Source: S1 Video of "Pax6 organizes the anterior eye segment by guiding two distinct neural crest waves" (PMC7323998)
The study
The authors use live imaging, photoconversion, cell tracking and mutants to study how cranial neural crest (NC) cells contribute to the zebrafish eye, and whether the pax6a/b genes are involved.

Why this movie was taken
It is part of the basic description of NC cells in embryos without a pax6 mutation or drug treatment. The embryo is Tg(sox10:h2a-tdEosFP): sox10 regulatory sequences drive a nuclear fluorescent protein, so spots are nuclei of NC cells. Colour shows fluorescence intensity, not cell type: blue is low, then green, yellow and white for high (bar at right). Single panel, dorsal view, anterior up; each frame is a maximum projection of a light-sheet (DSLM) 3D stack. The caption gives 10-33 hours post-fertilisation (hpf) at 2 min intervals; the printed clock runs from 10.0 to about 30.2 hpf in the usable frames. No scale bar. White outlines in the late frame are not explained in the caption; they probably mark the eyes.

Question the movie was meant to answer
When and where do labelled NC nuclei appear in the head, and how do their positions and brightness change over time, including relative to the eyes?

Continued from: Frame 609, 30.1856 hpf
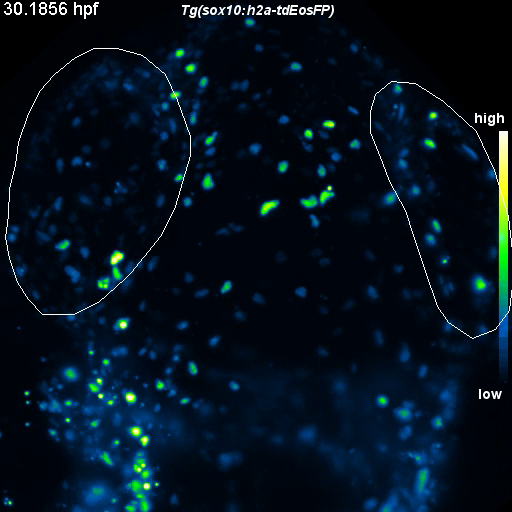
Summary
Cranial crest cells form at the neural plate border, become motile and move out around the eyes, where, as known from other work, they supply periocular mesenchyme. In this embryo, reporter-positive nuclei are not recognisable as crest at 10 hpf. Paired clusters appear posteriorly at about 11.3 hpf and become two converging, brightening columns by 13.5 hpf, as stable H2A-tdEosFP accumulates.

From about 13.9 hpf the columns loosen. Anterior cells (1NC) fan out at the front, lateral files extend outward, and 2NC cells occupy medial groups by 16.1 hpf. Cells move mainly forward and outward until about 18.5 hpf; left 2NC then stops advancing and rearranges within a chain and a packed cluster behind it, while both sides spread outward. By 21.7 hpf labelled cells flank both eyes, with the left eye's centre nearly empty. From about 22 hpf the 2NC chain dissolves and cells spread across the eye regions and the midline, while most nuclei dim and the left posterior sheet thins among small bright puncta. Some bright cells are still moving at 30.2 hpf.

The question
Partly answered. The timing and place of first appearance are fairly clear: no crest pattern at 10.0 hpf, then paired posterior clusters at about 11.3 hpf whose fronts extend anteriorly by 12.5 and 13.5 hpf. Total label rises to a plateau at about 16.5-17.3 hpf, falls steadily from about 18 hpf, and ends at roughly a fifth of its peak on the displayed scale, which saturates in the brightest nuclei; cells leaving the field or focus add to the fall. It stays highest posteriorly throughout. The 16.1 and 18.5 hpf frames show anterior, lateral and medial (2NC) populations; 21.7 hpf shows cells around the eyes, and 30.2 hpf shows them across both eye regions. Individual origins, depth over or under the eye, and final fates remain unresolved, because nuclei are not followed throughout, the projection merges depths and the eye outlines are drawn in.

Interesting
1. Left 2NC pauses before it spreads. Forward movement ends at about 18.5 hpf, nuclei within its outline stay at 45-49 until about 19.7 hpf, and the chain breaks up only after about 22 hpf. Cells may be held in a cohesive cluster, exchanging neighbours, until a signal releases them; a late Wnt-reporter wave in 2NC of another embryo of this study is a candidate. Fairly sure of the pause, unsure of the cause. Test by photoconverting the group, tracking it in 3D with eye and brain membranes labelled, and blocking Wnt signalling from 18 hpf.

2. Bright puncta smaller than nuclei are seen from about 20.4 hpf, become numerous in the left posterior sheet after about 22.7 hpf and persist. One nucleus beside the sheet condenses, becomes lobed and shrinks into round bodies by about 24.4 hpf, while a cell with one trailing punctum runs forward, then reverses. This could be cell death and clearance, from development or light damage. Fairly sure of fragments, unsure of cause or carrier. Test with an apoptosis reporter, a macrophage marker and reduced-light or unimaged siblings.

3. Most nuclei dim late, but a few stay bright, including cells at the left eye's posterior-medial margin. They might have sustained sox10 expression, perhaps as late 2NC, pigment or glial precursors, or divide less. Low confidence, since depth and bleaching matter. Test by photoconverting Eos, measuring newly made protein and following fate with lineage markers.

